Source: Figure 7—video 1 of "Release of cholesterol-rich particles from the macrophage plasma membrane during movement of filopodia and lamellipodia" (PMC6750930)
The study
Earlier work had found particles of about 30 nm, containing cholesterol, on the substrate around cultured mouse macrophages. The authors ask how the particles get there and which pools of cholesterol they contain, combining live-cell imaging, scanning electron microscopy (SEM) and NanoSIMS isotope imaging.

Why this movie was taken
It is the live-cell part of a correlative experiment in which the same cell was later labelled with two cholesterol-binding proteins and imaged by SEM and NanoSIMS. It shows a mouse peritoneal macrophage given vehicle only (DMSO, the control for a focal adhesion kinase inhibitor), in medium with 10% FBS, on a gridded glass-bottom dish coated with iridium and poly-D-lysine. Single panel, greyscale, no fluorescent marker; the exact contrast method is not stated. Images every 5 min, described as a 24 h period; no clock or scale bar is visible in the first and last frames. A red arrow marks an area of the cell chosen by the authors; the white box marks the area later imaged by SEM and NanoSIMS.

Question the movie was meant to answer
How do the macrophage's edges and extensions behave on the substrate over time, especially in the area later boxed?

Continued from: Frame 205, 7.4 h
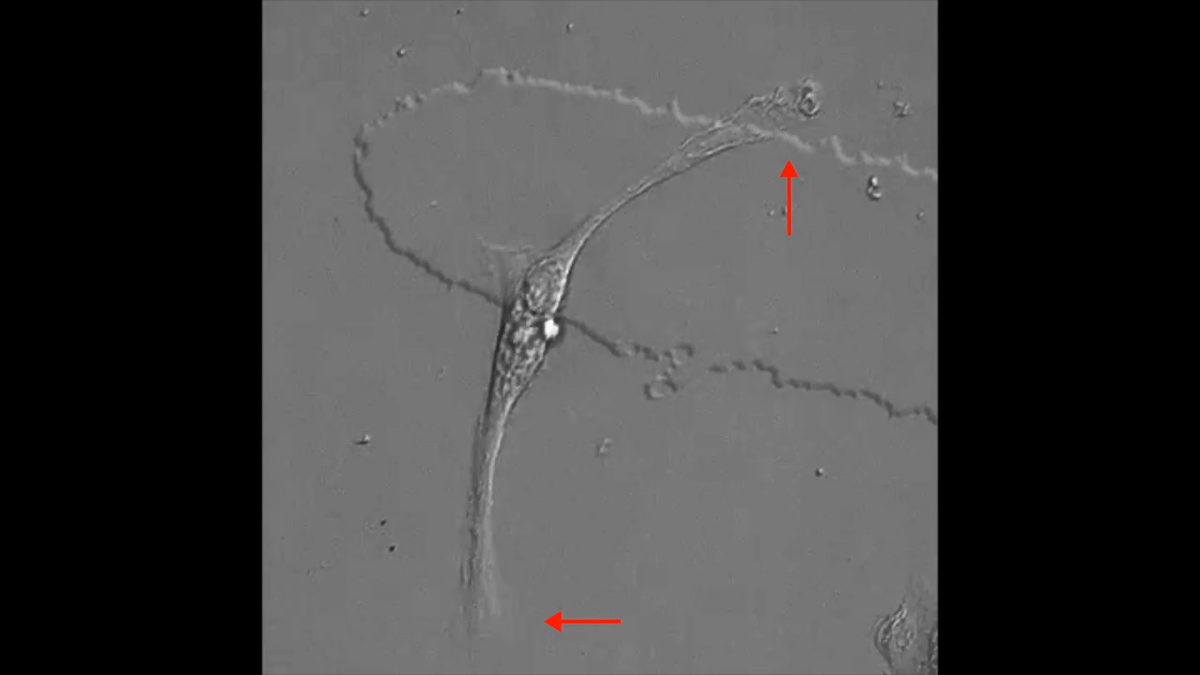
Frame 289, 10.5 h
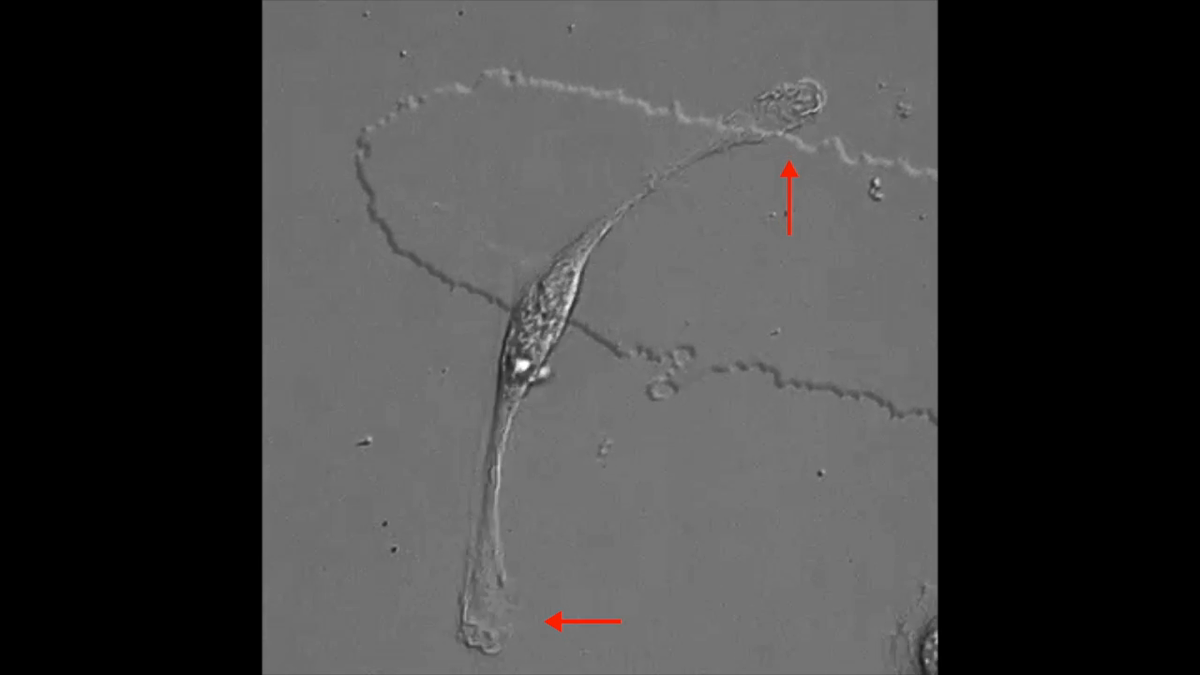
The macrophage keeps cycling both arms over the same ground, but its tips now behave partly independently of the shafts behind them. The ruffle-tipped arm slims to a strand at 8.7 h while its patch swells into a rounded, ruffled lobe. The shaft refills with parallel ridges from 9.1 to 9.7 h, thins again, and by 10.2 h leads to a barely visible end. By 10.5 h that end has regrown into a broad, ruffled lobe while the shaft is still slender. Local actin assembly in membrane that never fully let go probably explains this better than bulk refilling from the body.

The fringed arm spreads a foot at 8.0 h, hollows to ridged margins around a faint film at 8.5 h, and rebuilds a foot by 8.7 h. It is faint from 9.1 to 9.6 h, while the other arm is full, and ridged again from 9.9 h. Repeated hollowing fits edge adhesions outlasting cytoplasm, though any residue is unresolved.

The body shortens at 10.0 h as a thin lateral sheet reappears, then lengthens as the sheet fades. The two captured pieces spread apart across the body's width and shift between its margins, apparently transported separately.

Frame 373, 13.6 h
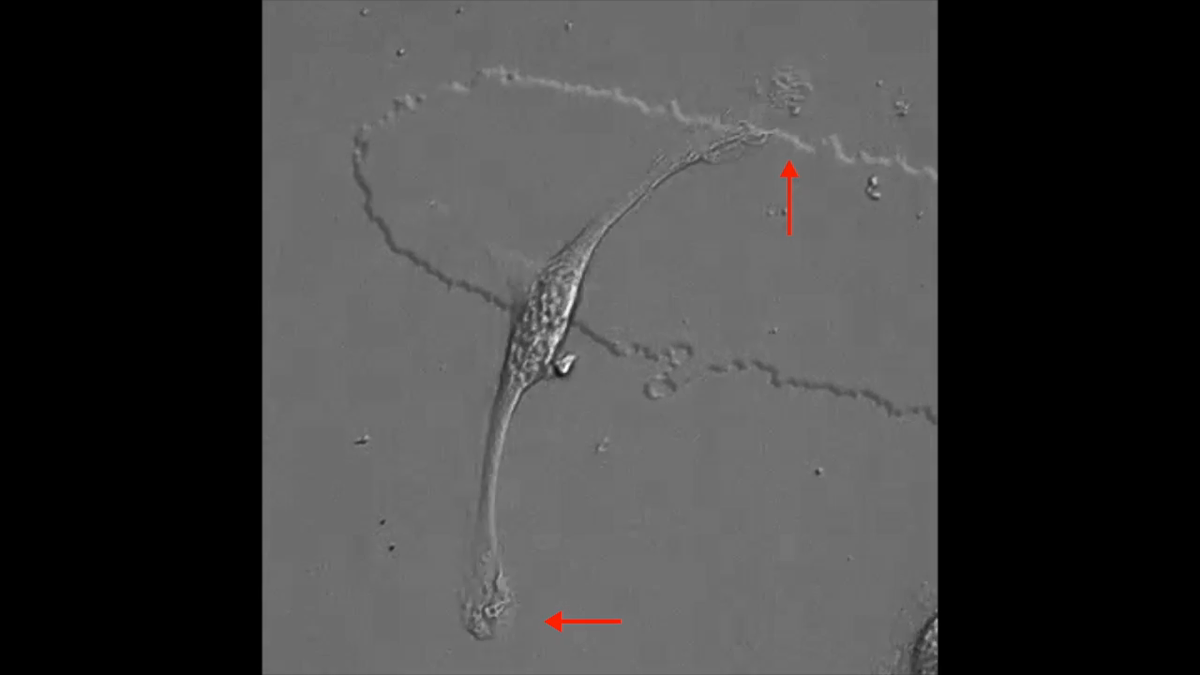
The macrophage alternates where it keeps its cytoplasm, so a loose see-saw between the arms gains support. From 11.0 to 12.0 h the shaft of the ruffle-tipped arm thickens while the fringed arm draws short of its old limit. At 12.5 h that shaft slims as the fringed arm spreads a foot with ridged margins; the pattern flips at 13.1 h and again by 13.6 h. Shared cytoplasm or contractile tension could couple the arms. The rebuilt foot stays short of the ground it covered in the first 10 h.

The far ruffled lobe does not follow its shaft: it fades abruptly at 12.0 h, expands at 12.5 h, shrinks again, and by 13.6 h is a ridged patch with no visible bridge to the arm. Its repeated regrowth favours living membrane joined by a film too thin to see, but a detached remnant is now a serious alternative; renewed ruffling would argue against it.

The captured particles cross the body and from 12.3 h jut from its margin, again favouring surface attachment.

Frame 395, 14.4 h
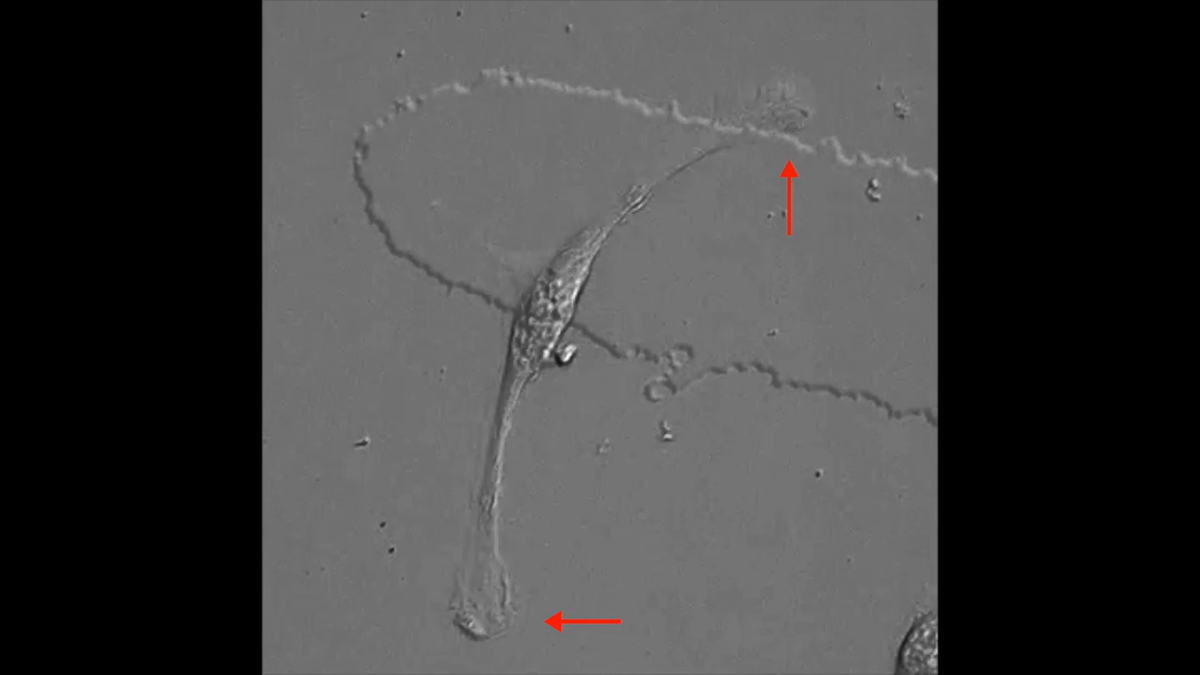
The macrophage re-enters the far ruffled patch, then empties that arm again as the opposite one refills. At 13.8 h the ruffle-tipped arm forks, and one ridged branch runs directly into the patch that had seemed isolated. This weakens the detached-remnant idea and favours living membrane, joined by a film too thin to see. The branch shortens by 14.0 h, and by 14.4 h thick cytoplasm has drawn back to a small ridged knot partway along the arm, with a taut strand continuing toward the tip. The patch nevertheless spreads into a wider, finely textured sheet, probably through local actin assembly, although its bridge is again unresolved.

The fringed arm's end fades almost completely by 14.1 h, while the other arm is broad, then rebuilds a foot at 14.2 h as that arm drains. This timing supports shared cytoplasm or tension. By 14.4 h the foot has ridged margins around a thin film, consistent with adhesion concentrated at its edges. The captured particles keep jutting from the body's margin.

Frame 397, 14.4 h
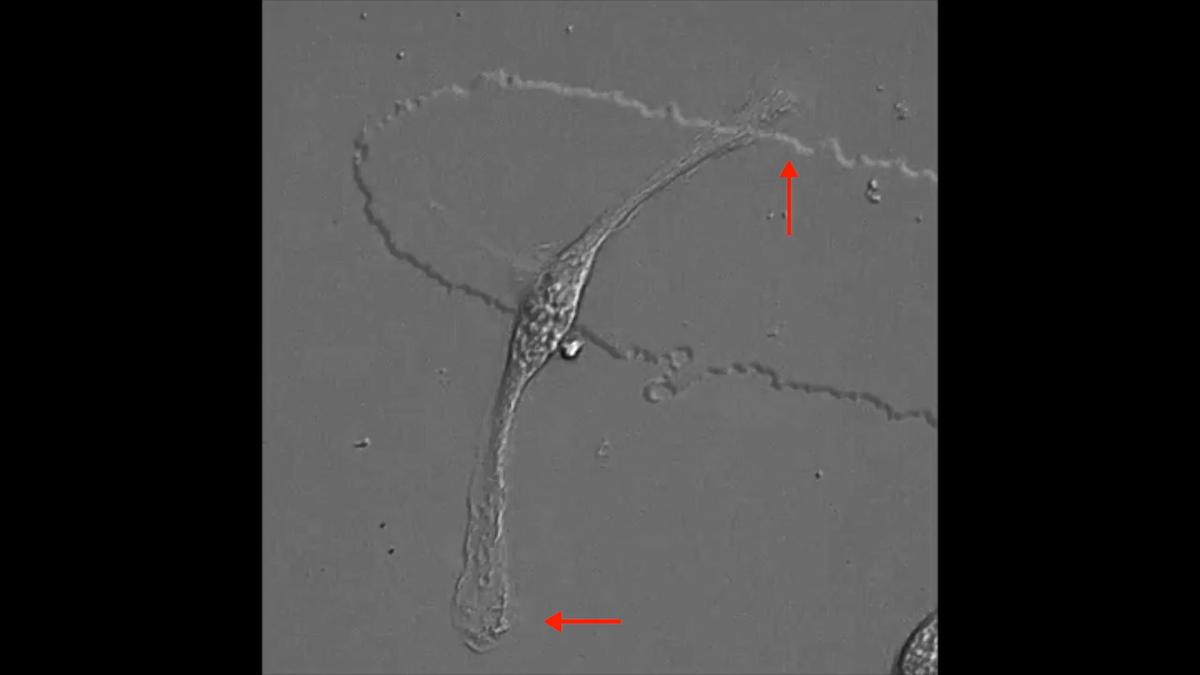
The macrophage refills the ruffle-tipped arm within minutes, between neighbouring time points. Cytoplasm that ended in a small knot now fills a broad, ridged shaft that runs along the former strand's path and meets the far patch at its tip. Flow along membrane still attached to the substrate, aided by local actin assembly, probably explains such a fast return better than building a new arm. This again argues against the patch being a detached remnant, and the knot may have been a pulse of cytoplasm already moving outward.

The patch itself narrows from a wide sheet to a granular tip in line with the arm. The ground it gave up looks bare, but particles of about 30 nm would not be visible.

The fringed arm widens at the same time, and its ridged foot lengthens slightly, so the see-saw is at best intermittent. Short streaks reappear beside the body, probably the edge of the lateral lamella, and the captured particles still jut from the body's margin.

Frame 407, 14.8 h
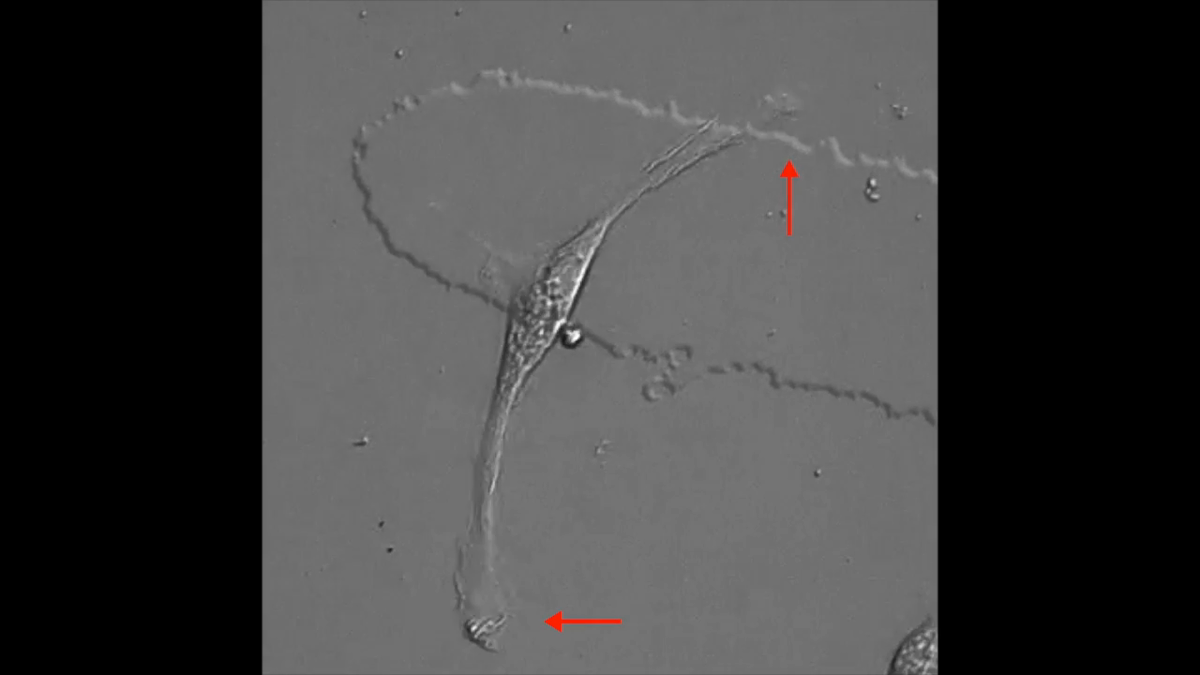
The macrophage now drains both arms at once, leaving ridged tips on the substrate beyond the withdrawn cytoplasm. The fringed arm's shaft slims by 14.6 h while its foot gathers into a compact, ridged pad, and at 14.7 h granular cytoplasm fills the arm's base. By 14.8 h that filling has receded and the distal shaft fades into a faint film, with a small terminal knot and a thin ridge along one former margin. Contraction against adhesions that persist at the tip and edge probably explains this pattern. The film may still connect the knot, so detachment is not shown.

The ruffle-tipped arm stays joined to its patch through 14.7 h, then splits into parallel ridges that stop short of it, leaving the patch faint and apparently isolated. Earlier re-entry favours a thin membrane bridge, though residue remains possible.

Simultaneous draining argues against a strict see-saw; a small ruffled sheet returns beside the body. The captured particles still jut from the body's margin.

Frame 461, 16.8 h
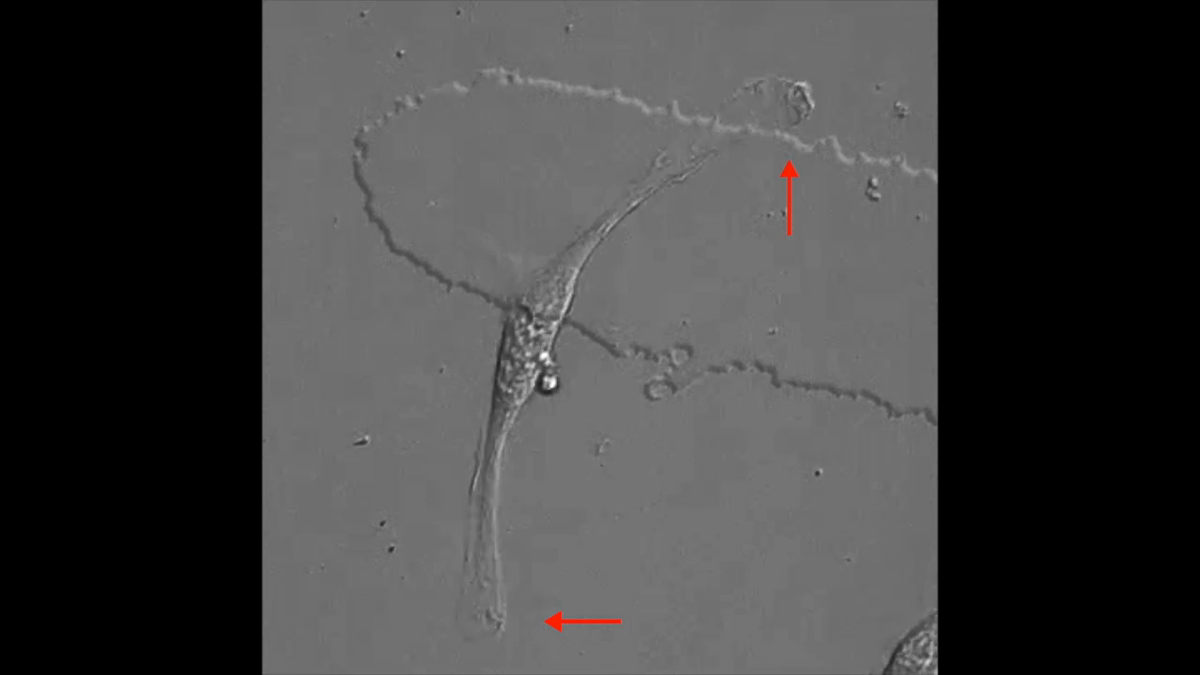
The macrophage keeps both tips active while the cytoplasm behind them thins. The fringed arm's terminal knot opens by 14.9 h into a broad, ruffled foot, so it was living membrane rather than a detached fragment. By 15.0 h thick cytoplasm has drawn well back, leaving a faint film and two tiny specks near the old margins; the specks are gone by 15.1 h. The tip rebuilds as two ridged lobes at 16.1 h, then hollows again to thin margins around a film, consistent with adhesions concentrated at the edges.

Beyond the ruffle-tipped arm, the far patch is reached by ridges at 15.0 to 15.1 h, faint at 16.1 h, rebuilt as a folded sheet by 16.4 h and curled into a compact ruffle by 16.8 h, although the arm's thick cytoplasm has drawn back. An arched ridge now runs from the ruffle back toward the arm, probably the margin of a thin connecting film. This strengthens the case for living membrane over detached residue.

The body's side ruffle folds up at 15.1 h, recedes and flares again at 16.0 h. The captured particles travel along the body margin toward the fringed arm, the smaller piece staying close to the larger, which favours surface transport.

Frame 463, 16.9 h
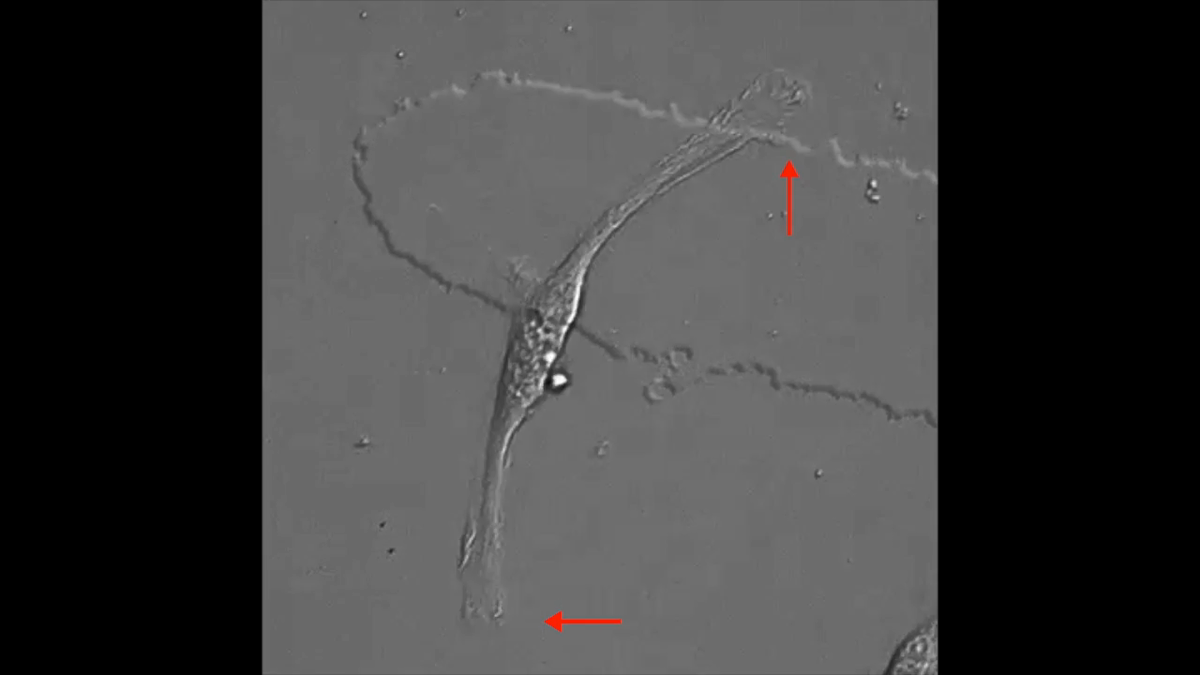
The macrophage pushes the ruffle-tipped arm back into its far patch within about one imaging interval. The arm's cytoplasm advances as two ridges, one running into the former arched ridge and on to the patch, the other reaching a pointed corner, with a thin film between them. The compact ruffle opens into a flatter, finely ridged lobe in continuity with the arm. This supports reading the arch as the margin of a thin, attached membrane that cytoplasm and actin can quickly re-enter, and further weakens the detached-residue idea for the patch.

The fringed arm keeps its length but ends in a faint film between two margins, each with a small terminal ridge, and a thicker ridge bows out along one side. Adhesion concentrated along the edges remains the likely explanation. A small ruffled sheet also reappears beside the body, so protrusion is again active at several sites. The captured particles stay on the body's margin.

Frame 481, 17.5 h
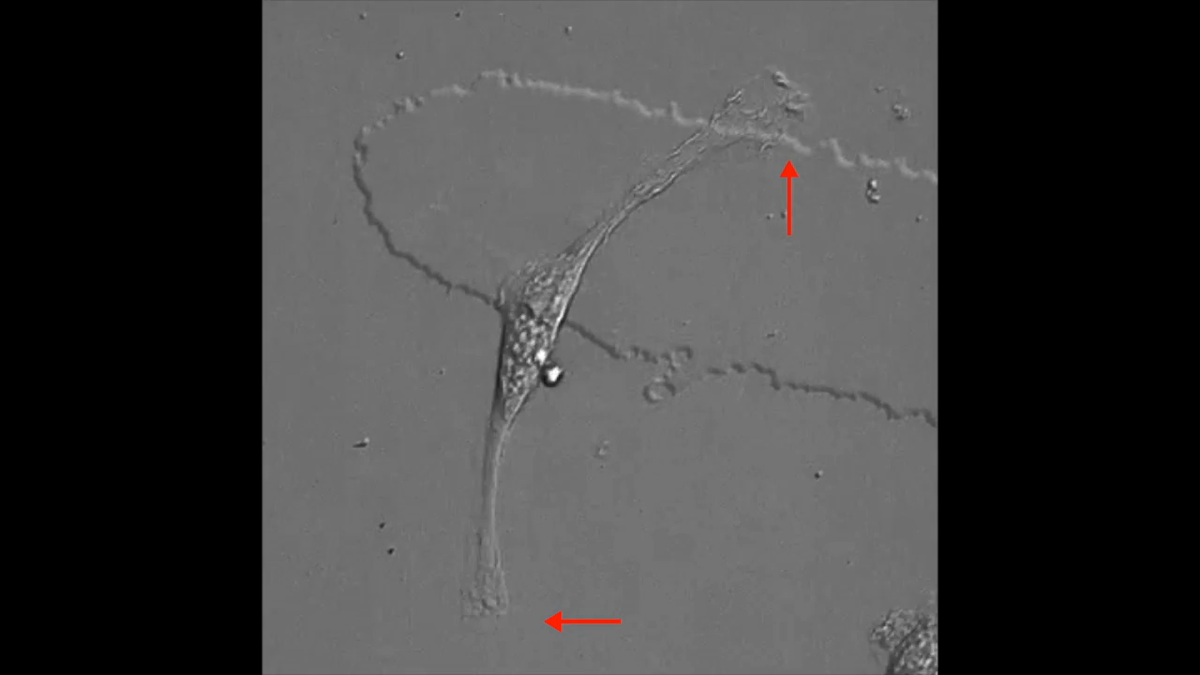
The macrophage again ruffles its far patch while the arm behind it drains, then refills that arm. The shaft slims to a strand by 17.2 h as the patch folds into a compact, granular ruffle, so actin assembly at the tip probably does not need bulk inflow at that moment. By 17.3 h the distal shaft splits into ridges leading to the patch, and by 17.5 h the shaft has thickened and the patch has flattened into scattered ridges joined by a thin film, further support for attached, living membrane.

The fringed arm briefly fills and folds at its base at 17.1 h, then narrows to a slim shaft with a small granular foot on its old ground. Meanwhile granular cytoplasm moves into the body's side, and by 17.5 h a broad shoulder has replaced the faint side ruffle. Cytoplasm may be shifting from the fringed arm toward the body and opposite arm, though volume cannot be measured here. The captured particles stay on the margin. The neighbouring cell extends a ruffled lobe, without contact.

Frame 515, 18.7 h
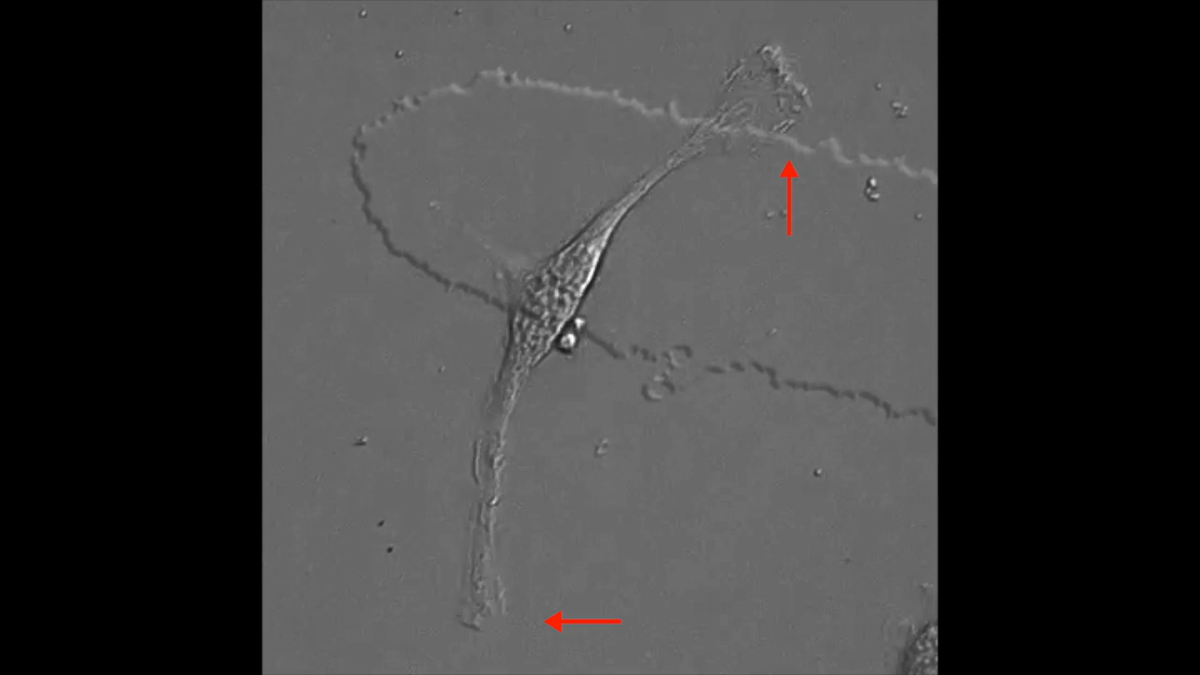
The macrophage shifts its body toward the ruffle-tipped arm while both tips stay on the substrate. The broad shoulder of granular cytoplasm narrows at 17.6 h, flares once more at 17.7 h with a ruffled margin and a round vacuole, and is gone by 17.9 h. The vacuole, perhaps a macropinosome, is smaller at 17.9 h and is not visible in the next image. By 18.7 h the body is a compact spindle closer to that arm, consistent with contraction pulling it along.

The far patch is rebuilt rather than shed: it joins the arm as an arched ruffle at 17.9 h, folds up at 18.1 h as the distal shaft fades, then pushes slightly outward. By 18.7 h it is a ridged margin around a thin film continuous with the arm, again favouring living membrane whose edge assembles actin locally.

The fringed arm stays slim with a fading foot until 18.5 h, then shows ridged margins along shaft and tip, suggesting renewed edge activity without much thick cytoplasm. A faint, now dotted streak persists at the side lamella's old corner beside the body; it could be a retraction fibre or residue. The captured particles move with the body, so some earlier "transport" may have been passive carriage.

